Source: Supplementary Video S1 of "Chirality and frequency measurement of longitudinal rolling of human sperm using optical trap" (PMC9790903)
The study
The authors hold single live human sperm, from semen of patients seeking in vitro fertilization, in an optical trap (infrared laser focused by a 60x water-immersion objective) and film them to study the orientation of the trapped cell and the motion of its head.

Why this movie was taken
It is cited as an example of a vertically trapped sperm, with the long axis roughly along the optical axis. One panel, transmitted-light, no fluorescent marker; grey levels come from light passing through the cell. The camera views from below. The head's centroid is in the focal plane; most of the tail should be out of focus, and whether a part lies above or below focus changes its brightness pattern. The crop is 90 by 90 pixels; no scale bar or clock is printed. Recording was at 90 or 200 frames per second depending on the patient; which applies here is not stated, nor are the patient, trap height or tail direction. Many frames are repeats (about 429 distinct of 1286). Medium: fertilization medium, about 25 °C.

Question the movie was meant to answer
How does the projection of the trapped head move over time, in which direction if it turns, and which way does the cell point along the optical axis?

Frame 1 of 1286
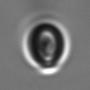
The system is one live human sperm whose flagellum keeps driving it while an infrared trap holds its head. The head is a flattened, paddle-shaped cap of tightly packed chromatin, covered in front by the acrosome and joined through the neck to a mitochondria-wrapped midpiece and a long tail. Known from other work, dynein motors slide the axoneme's microtubule doublets, powered by ATP from glycolysis and mitochondria, and the resulting bending wave pushes the cell forward. The beat is not strictly planar, so a free sperm often rolls about its long axis as it swims. The trap opposes net travel but leaves the head able to turn and wobble, so head motion becomes an indirect readout of a flagellum that is largely hidden.

At the start, the head projects as a compact, slightly egg-shaped outline with no sharp tail trailing beside it, which supports a cell standing roughly along the optical axis. The outline narrows to one side, where a bright patch lies; this is probably a thin edge of the paddle tipped out of focus, because in other bright-field work a tilted human sperm head shows a bright narrow edge (PMC10729817). A very faint dark smear beyond the opposite, rounder end may be the blurred tail. One frame cannot show whether the head is turning, or whether the tail points up or down.

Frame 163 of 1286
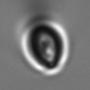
The sperm is rolling steadily about its long axis in the trap, clockwise as the camera sees it, which thermal jostling could not produce because it would swing the head either way. The head's long profile advances by about 33 degrees in each distinct frame, so one turn takes about eleven, and the cell completes about five turns in this interval without a reversal. The small clockwise steps also carry the narrow end along with them, for example from the bottom of the outline through lower left to the left in the first few frames. The head's centre stays put while its outline lengthens, shortens and changes rim brightness, so the roll comes with rocking of the tilt.

A blurred dark shadow, probably out-of-focus midpiece or proximal tail, swings from side to side along the upper margin, about once every six to seven distinct frames. It swings faster than the head rolls, as a beating flagellum on a slower-rolling cell would.

The shadow is dark rather than bright. In other bright-field work on human sperm, parts nearer the objective than the focal plane look dark and parts beyond it bright (PMC10729817). The tail therefore probably points down toward the camera and the head up, although that contrast rule depends on the optics.

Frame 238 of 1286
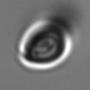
The sperm keeps rolling clockwise as the camera sees it, about 2.2 turns in this interval at roughly 32 degrees per distinct frame, while the direction in which the cell leans changes much less. The head's narrow edge is carried round with the roll, for example from the bottom through lower left and left to the upper left in successive frames. The blurred shadow mostly stays on the upper side, swinging left and right, and briefly reaches the right flank. This fits a slightly tilted cell rolling about its long axis while its midpiece or proximal tail beats; flexing at the neck could add to the swing.

The outline's width and rim brightness rise and fall again within each turn, so the head is probably rocking through focus as it rolls rather than drifting away from it.

The shadow is very dark now, where it abuts the head at one side of its swing. It has looked similarly dark at this point of earlier swings, so this is a phase of the beat. Its consistent darkness keeps the visible tail on one side of focus, most likely the near, downward side.

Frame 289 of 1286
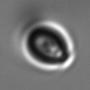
The flagellum keeps the sperm rolling clockwise as the camera sees it, by about 1.7 turns in this interval at roughly 36 degrees per distinct frame. No step reverses, so this is continued rolling and not back-and-forth rocking. The two edges of the flattened head look alike, yet one narrow edge can be followed from the left through upper left to the top in successive frames, which ties the roll to the cell body itself.

The clarity of the narrow end depends on tilt as well as roll. It is sharpest when it lies opposite the shadow, as it does now, where the paddle tips furthest out of focus. In other phases of the turn, both ends look rounded and the shadow nearly vanishes. The cell probably stands more upright then, or the tail has swung behind the head.

The shadow, probably midpiece or proximal tail, also passes faintly beside the right and lower-right flank, so it is not confined to the upper side. It remains dark whenever it can be seen, which still favours a tail pointing down toward the camera.

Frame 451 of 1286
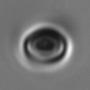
The flagellum keeps the sperm rolling clockwise as the camera sees it, about 4.9 turns in this interval at roughly 33 degrees per distinct frame. The roll is fairly even, while the tilt rocks on top of it: the head's length and core brightness rise and fall about once per turn.

The shadow, probably midpiece or proximal tail, swings across the upper side on its own shorter cycle and sometimes reaches the right flank. Because beat and roll run at different rates, the tail meets the head at a different roll angle on successive swings. When it lies along the head's long profile, the far edge narrows; when it lies across a flat face, as now, both edges look alike. Matching ends therefore need not mean an upright cell.

The soft rim and dark centre seen now recur within the turn, as does the sharper, mottled look between them, so they mark a phase of roll and tilt and not a lasting shift in focus. The shadow stays dark, in keeping with a tail below the focal plane.

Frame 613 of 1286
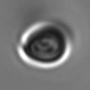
The flagellum is still driving the same clockwise roll as the camera sees it, now slightly faster at about 36 degrees per distinct frame, and the sperm completes about 5.5 turns in this interval. Late in the interval one notched narrow end can be followed without a break from the right through the bottom, left and top to the upper right, about three quarters of a turn in eight steps. That is hard to explain by rocking or by an anticlockwise turn. The notch is therefore a real edge of the paddle, although it fades at some tilts and the opposite edge then becomes the clearer one.

The rim is sharp and the interior pale and mottled now, but a few frames earlier the same head showed a soft rim and a dark core. This is the roll-and-tilt cycle repeating within each turn.

The shadow shows as a diffuse patch at upper left and a tighter arc hugging the upper-right margin. The arc has appeared before when the narrow end lay at this side, so it may be a nearby part of a curved tail or refraction at the head's edge. Both are dark, which again fits a tail below the focal plane.

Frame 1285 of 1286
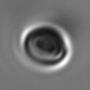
The trap still holds the sperm's head in the same place, and the flagellum has kept it rolling clockwise, as the camera sees it, throughout this long interval: about 20.6 turns at the same average of 33 degrees per distinct frame. No clear stop, reversal or lasting slowdown appears, so neither the trap nor fatigue has visibly weakened the cell by the end of the clip.

The head now shows an off-centre dark core with a pale crescent and the narrow end at lower right. Only a few frames earlier it was mottled with a sharp rim, just as in previous turns. The spots and the dark core alternate within each turn, which fits a tilted, dense head refracting light differently as it rolls; they should not be read as fixed nuclear vacuoles appearing or disappearing.

The shadow, probably tail, still swings along the upper side, dark throughout, and lies at upper right now. The tight arc appeared again a few frames ago, so it belongs to a phase of the cycle. Overall the views show a near-vertical, somewhat tilted sperm in sustained one-way roll, with its tail probably pointing down toward the camera; that last point rests on the contrast rule.

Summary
An infrared trap holds the flattened head of a live human sperm while the rest of the cell stays free to turn. Known from other work, dynein motors use ATP to bend the tail, and a non-planar beat can roll the cell. Here the flagellum is the likeliest source of head motion, though its waveform is never resolved.

From the first frame to the last, the cell rolls about its long axis in one direction, clockwise as the camera sees it. The head's profile advances about 33 degrees per distinct frame, one turn in about eleven, close to 40 turns in all. The average rate stays between about 30 and 37 degrees throughout. The head stays in place while its length, rim and core contrast change about once per turn, so tilt rocks along with the roll. A blurred dark shadow, probably midpiece or proximal tail, swings along one side of the head about every six to seven distinct frames.

If the 429 distinct frames are consecutive camera frames, the movie spans about 4.8 s at 90 frames per second or 2.1 s at 200. The roll is then about 8 or 19 turns per second, and the shadow's swing about 14 or 31 per second. Free human sperm rolled at 7.8 ± 2.7 turns per second in one study (PMC8249298), which fits the slower setting better.

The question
The movie answers the first two parts. The trapped head's projection turns continuously clockwise on screen, with no sustained reversal, while it changes width and internal contrast and stays in place. An anticlockwise turn would need nearly half a turn in every frame, and one notched edge can be followed clockwise for most of a turn (frames 571–595). The compact outline supports a near-vertical, somewhat tilted cell.

The third part is answered with moderate confidence: the tail probably points down toward the camera and the head up. Its shadow is dark, and parts of a human sperm nearer the objective than the focal plane look dark in bright field (PMC10729817), although the sign depends on the optics. In another movie of this study (Video 2), a trapped sperm has a bright neck and a bright streak along its tail, and it rolls the opposite way on screen. That pair is what one shared sense of roll would give in two cells pointing opposite ways. The sense itself cannot decide up from down, because reports disagree: anticlockwise seen from head to tail in one (PMC10729817), clockwise in another (PMC8249298), and either way in trapped sperm (PMC3926395). Tail-down here would match the first, if the image is not mirrored.

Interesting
1. The shadow mostly occupies the same broad sector while the head turns through it dozens of times. The cell keeps a preferred lean, perhaps from an asymmetric beat, neck flexion, trap misalignment or flow. I am fairly sure of the pattern, but not of its cause. Test: image the tail at several focal depths and repeat with the trap realigned and flow measured.

2. The shadow swings about 1.7 times for each turn of the head, so beat and roll are not locked one to one in the view of the camera. A polarized trap twisting the flattened head is a weaker explanation for the roll, because a nearly still trapped sperm in another movie of this study (Video 4) shows no net turning. Confidence is moderate, since that is a different cell and the trap settings may differ. Test: rotate the laser polarization, vary power and compare immotile sperm.

3. Internal spots and a dark core alternate within each turn (compare frames 589–613 and 1264–1285). Refraction through a rolling, tilted head is likeliest; nuclear vacuoles contributing is only a guess. Test: compare three-dimensional phase imaging with DNA staining in the same cell.

